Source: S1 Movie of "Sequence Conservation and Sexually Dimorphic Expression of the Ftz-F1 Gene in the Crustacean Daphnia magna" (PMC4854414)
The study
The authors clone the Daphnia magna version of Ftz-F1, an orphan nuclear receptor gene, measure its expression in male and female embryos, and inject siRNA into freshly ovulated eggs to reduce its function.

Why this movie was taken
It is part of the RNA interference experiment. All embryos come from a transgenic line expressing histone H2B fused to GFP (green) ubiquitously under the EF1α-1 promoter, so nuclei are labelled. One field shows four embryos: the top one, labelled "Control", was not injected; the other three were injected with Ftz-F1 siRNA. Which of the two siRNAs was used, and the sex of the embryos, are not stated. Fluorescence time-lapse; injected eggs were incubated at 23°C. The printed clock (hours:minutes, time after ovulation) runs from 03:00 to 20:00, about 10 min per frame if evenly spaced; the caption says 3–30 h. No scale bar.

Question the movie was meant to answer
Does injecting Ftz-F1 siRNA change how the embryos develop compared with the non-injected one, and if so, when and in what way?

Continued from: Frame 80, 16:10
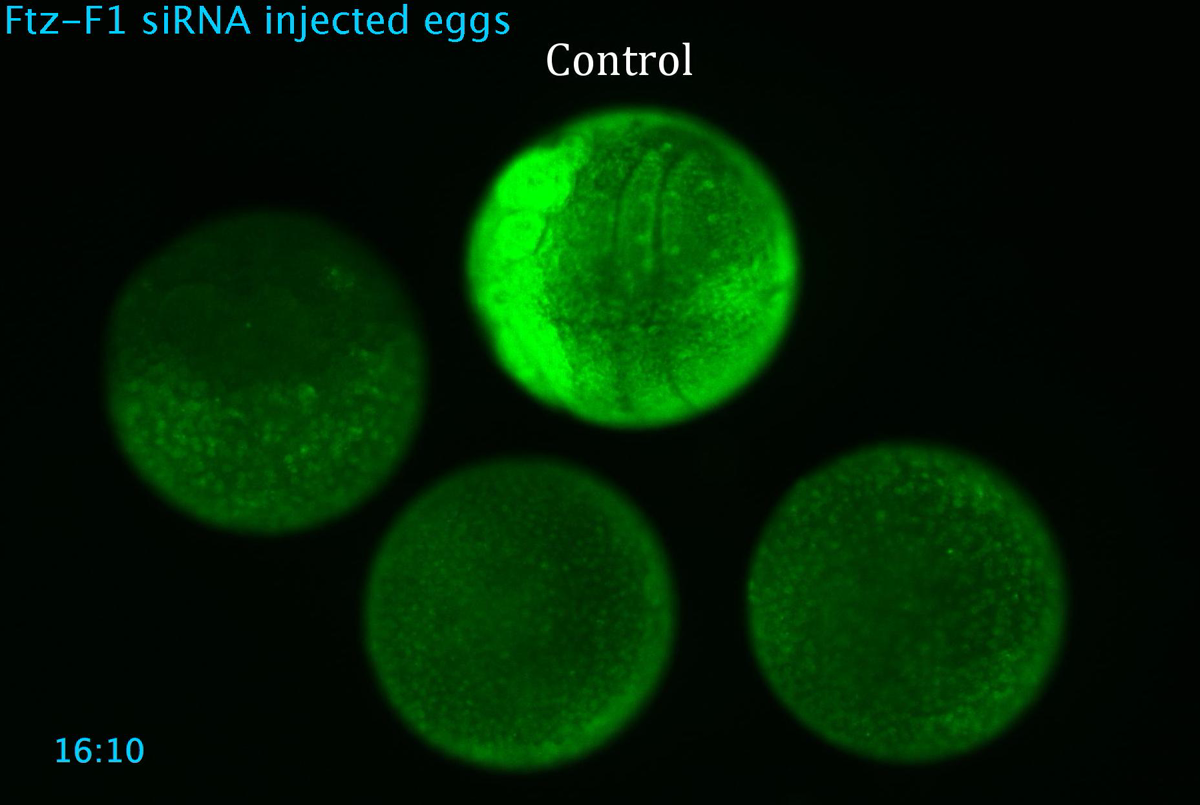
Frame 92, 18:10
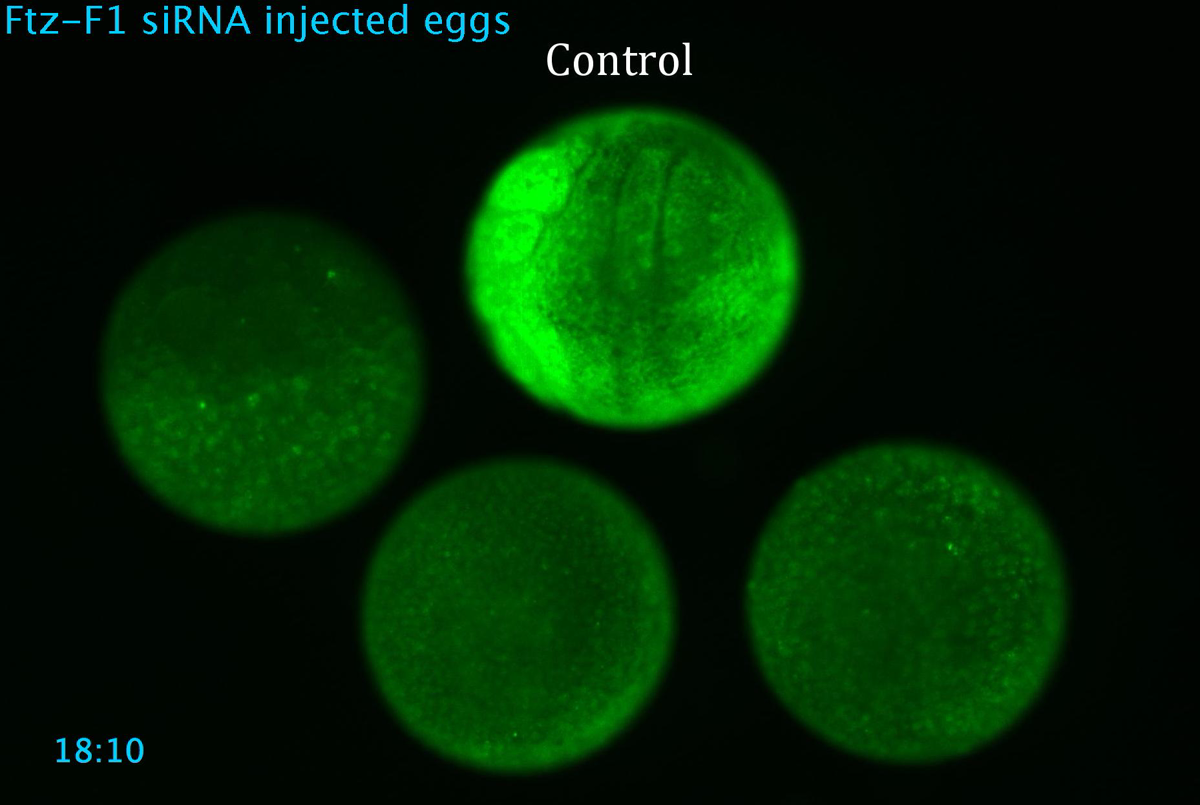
The control is holding its limb rudiments rather than adding new ones. The two lobes and the oblique groove beside the second one are almost the same as at 16:10, so any growth or folding over these two hours is too slow to show from this side. One of the two furrows stays deep, the other begins to soften and the transverse seam stays weak, so the case for a lasting fold now rests on the furrows alone.

The left injected egg is deteriorating further. Its nuclei lose contrast and the border of its nucleus-free cap blurs and no longer retreats, even creeping back slightly, as if the contraction that drew the blastoderm away has ended. The diffuse glow rises by a similar proportion in all three injected eggs, as a shared change in display scale would produce, so it is not evidence of H2B-GFP leaking from failing nuclei. The stranded cluster flickers between a diffuse patch and a few intense points, so pyknosis there is possible but not shown. The right egg gains a small group of similar points from about 17:20 and the lower egg's nuclei become fainter; neither resumes morphogenesis. Arrest may be giving way to scattered cell death, from siRNA or injection injury.

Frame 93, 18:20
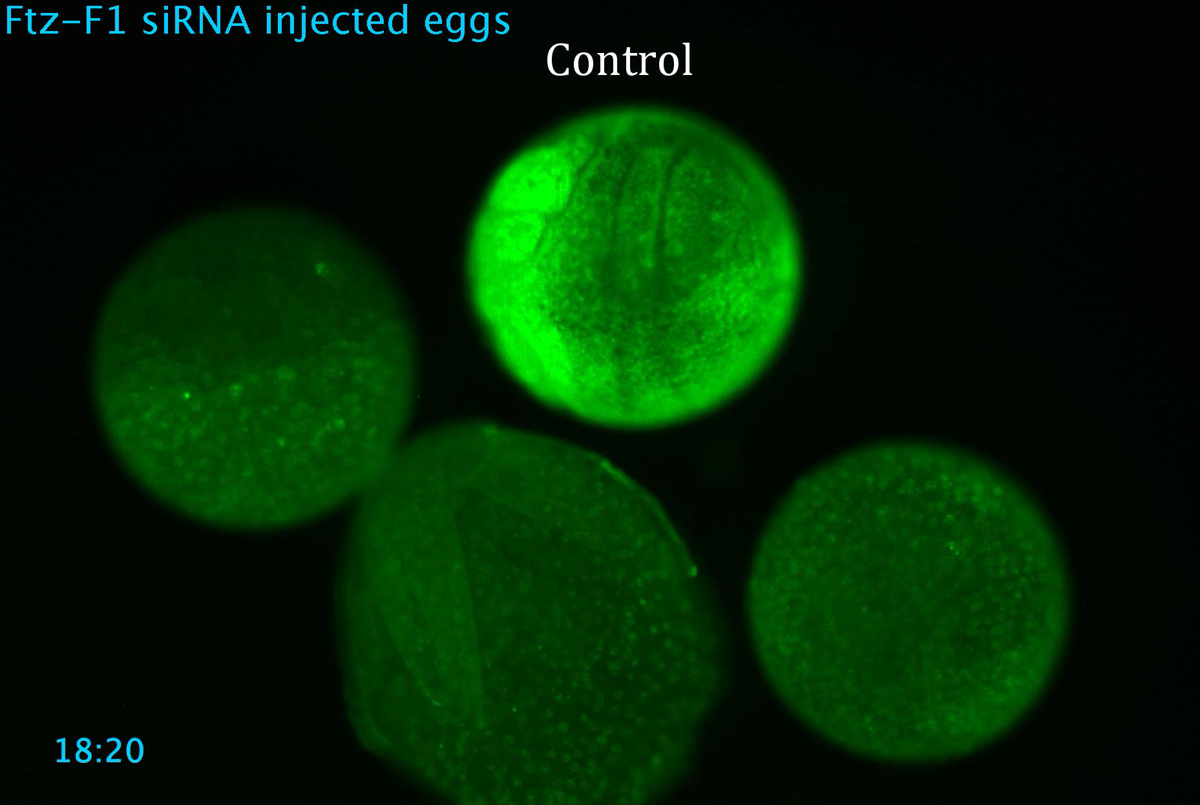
The lower injected egg has suddenly lost its mechanical integrity, probably because its envelope split and the contents slumped and spread. Within one ten-minute interval, after hours with almost no change, its smooth sphere becomes an irregular body about a quarter wider, with straight-edged pleats. A thin bright band along its margin ends abruptly and could be a torn or rolled edge of membrane or cell sheet. In *Daphnia*, failing osmotic control can swell an egg until it bursts; delayed failure at the injection wound is also possible. So is early splitting of the outer envelope, which embryos of this line normally cast at about 22 h (PMC7546464), even though this egg has no organ rudiments.

Its nuclei remain discrete and now look rounder, so chromatin has not dispersed. Stretching and flattening of the surface into focus probably explain their clearer outlines and slightly wider spacing.

The left egg shifts slightly, probably pushed by its spreading neighbour. The control keeps its rudiments and furrows, and the right egg stays arrested. Rupture in one egg cannot be assigned to Ftz-F1 loss.

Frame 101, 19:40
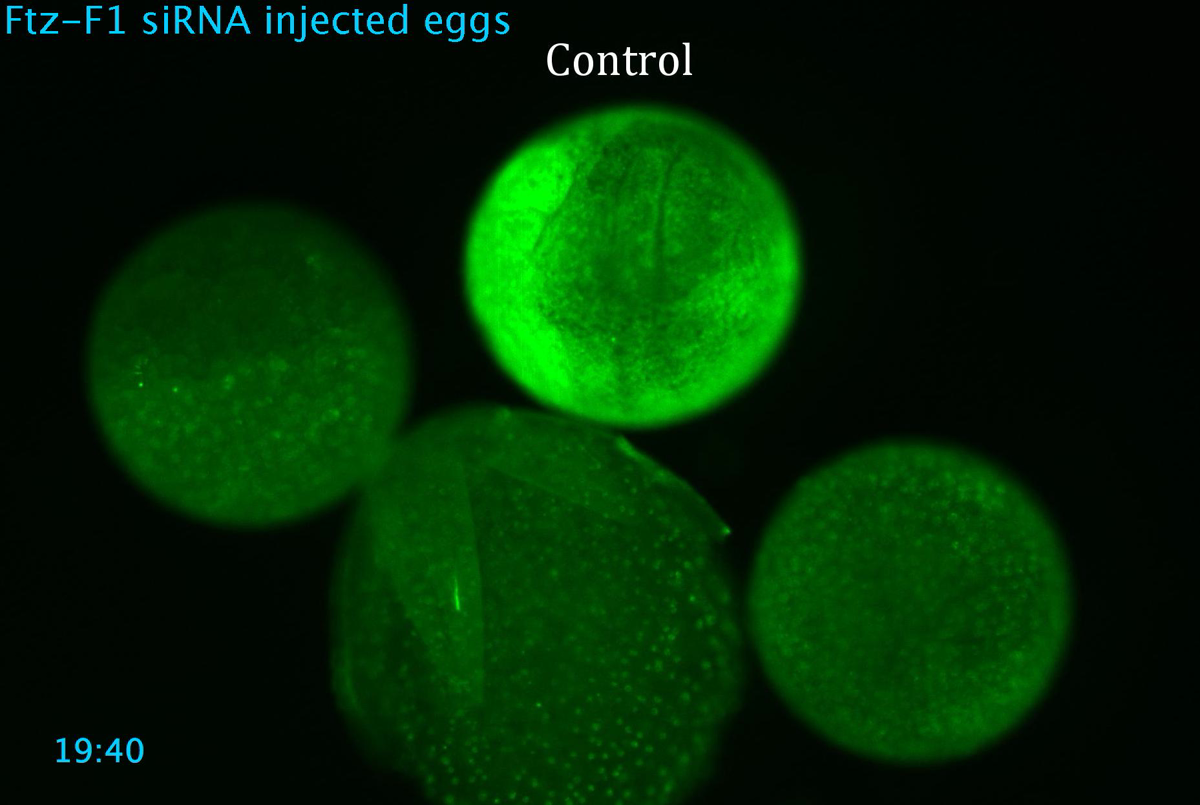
The ruptured injected egg has nearly stopped spreading. Most of its widening fell in the first ten to twenty minutes, and over the rest of these 80 minutes its outline gains only a few percent, as expected once internal pressure has been released and viscous contents settle. Its pleats persist, and the free end of its marginal band is carried slightly outward, which favours a torn sheet or envelope edge. Its nuclei become more distinct, probably because they flatten into focus, so this is not evidence of recovery. From about 18:50 a needle appears in one pleat and brightens steadily. It is several nuclei long, too large for a mitotic figure; a tight fold seen edge-on or drawn-out chromatin is possible.

The left egg's nuclei blur further and a few intense points appear, consistent with continuing death. The right egg stays arrested.

The control keeps its rudiments, but its limb clefts soften and one of the two furrows fades, perhaps partly through focus. My claim of lasting folds now holds clearly for only one.

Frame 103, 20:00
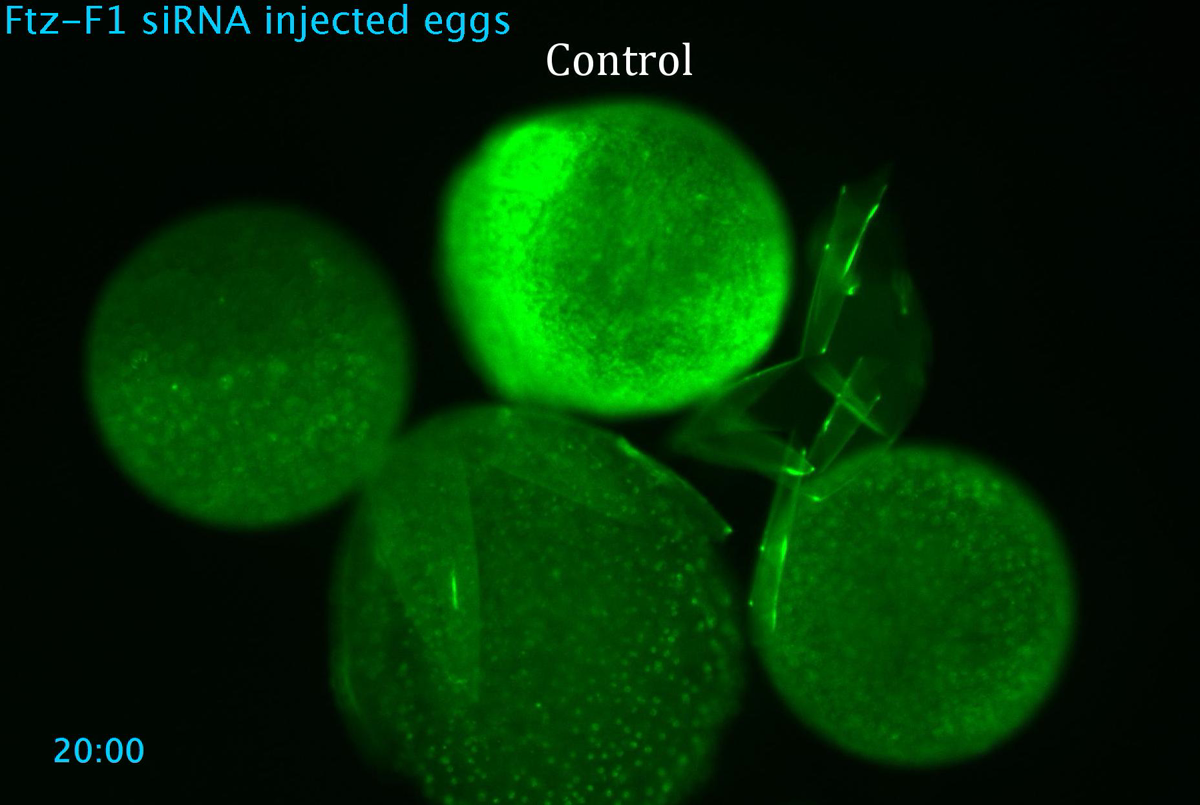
The control has probably shed its outer egg envelope. By 19:50 a crumpled, nucleus-free sheet lies beside it, and the embryo has shifted away, widened slightly and lost its smooth spherical outline. *Daphnia* embryos normally cast off this chorion while the vitelline membrane remains beneath (PMC4108089), at about 22 h in this reporter line (PMC7546464), with osmotic swelling a likely driver. The right egg touches the sheet but keeps its shape, so it is a less likely source.

The control's remaining furrow shortens and is barely traceable by 20:00, while its rudiments persist. The furrows were therefore probably folds or wrinkles maintained by confinement, rather than lasting anatomical structures, although the embryo has also moved partly out of focus.

The shed envelope's pleats and intense needles closely match those of the lower injected egg, so that egg's needle is probably folded membrane, not chromatin. Its envelope may have split on a similar schedule, releasing contents never organised into a body.

The left and right eggs remain enclosed and arrested, but siRNA effect and injection injury still cannot be separated.

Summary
A *Daphnia* egg multiplies its nuclei around yolk, arranges them into a surface blastoderm, then moves cells inward and folds tissue into organs. H2B-GFP follows this through chromatin. At 03:00 all four eggs are cleaving, the control one to two cycles behind; by 05:10 all have a blastoderm and the control has overtaken the left and right eggs. From about 06:00 the control's nuclei converge, probably in gastrulation, and its signal climbs to about 2.4 times that of the right and lower eggs by 08:50. Grooves outline lobes from 11:10, probably limb or head rudiments, which are distinct by 14:00 and persist. A crumpled sheet, probably its outer envelope, lies beside it by 19:50.

The injected eggs build no organ rudiments. The left and right eggs keep coarse, sparse nuclei after a late, incomplete round of mitosis around 06:10–06:50; the left shows no convergence and the right only a crowded, briefly bright margin. The lower egg forms a depression and then a faint patch, possibly weak gastrulation, that fades slowly. By 14:00 nuclei have withdrawn from nearly half the left egg's visible face. The lower egg opens abruptly at 18:20 and spreads.

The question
The movie answers this partly. Development clearly differs: all three injected eggs cleave at 03:00, yet show no organ rudiments while the control has them at 14:00 and 18:10. The difference begins with slowed nuclear increase in the left and right eggs by 05:10, becomes plain around gastrulation (06:00–07:30), and then looks like arrest with deterioration rather than delay. An early lag cannot explain it, because the injected eggs started ahead. In the same reporter line, knocking down the ecdysteroid gene *Spook* also arrests embryos at gastrulation while embryos injected with control siRNA develop on (PMC7546464), so injection need not cause arrest; but those are other embryos. The movie cannot assign the cause to Ftz-F1 loss: its control was not injected, only one control is shown, and knockdown is not measured. Control-siRNA injection and rescue are needed. The clock stops at 20:00, so later outcomes are unseen.

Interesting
1. H2B-GFP in the control rises relative to all three injected eggs, from about equal at 06:10 to about 2.4 times the right and lower eggs by 08:50, then levels off. The injected eggs keep nearly constant ratios to one another, so their apparent dimming is probably display scaling. They may fail to switch on zygotic expression, or may simply have fewer or failing nuclei. The ratio is clear, the mechanism uncertain. Measure GFP per nucleus at fixed scaling and nascent transcripts, with control siRNA and transcription blockers.

2. The left egg's blastoderm draws back from one cap, from about 10% of the visible diameter at 10:40 to about half by 15:30, then stops, leaving a stranded cluster. Edge nuclei move while those opposite hardly do, so I am fairly confident of retraction rather than rotation. It suggests lost adhesion, contraction or local death, perhaps from the injection wound. Mark the injection site, and image membranes and a cell-death dye.

3. The lower egg opens at 18:20, before the control's probable envelope shedding by 19:50. Envelope splitting may depend on egg age or osmotic pressure rather than organ formation. Confidence is low: injury could explain it, and the other injected eggs stay enclosed. Compare splitting times in arrested, uninjected eggs at different osmolarities.

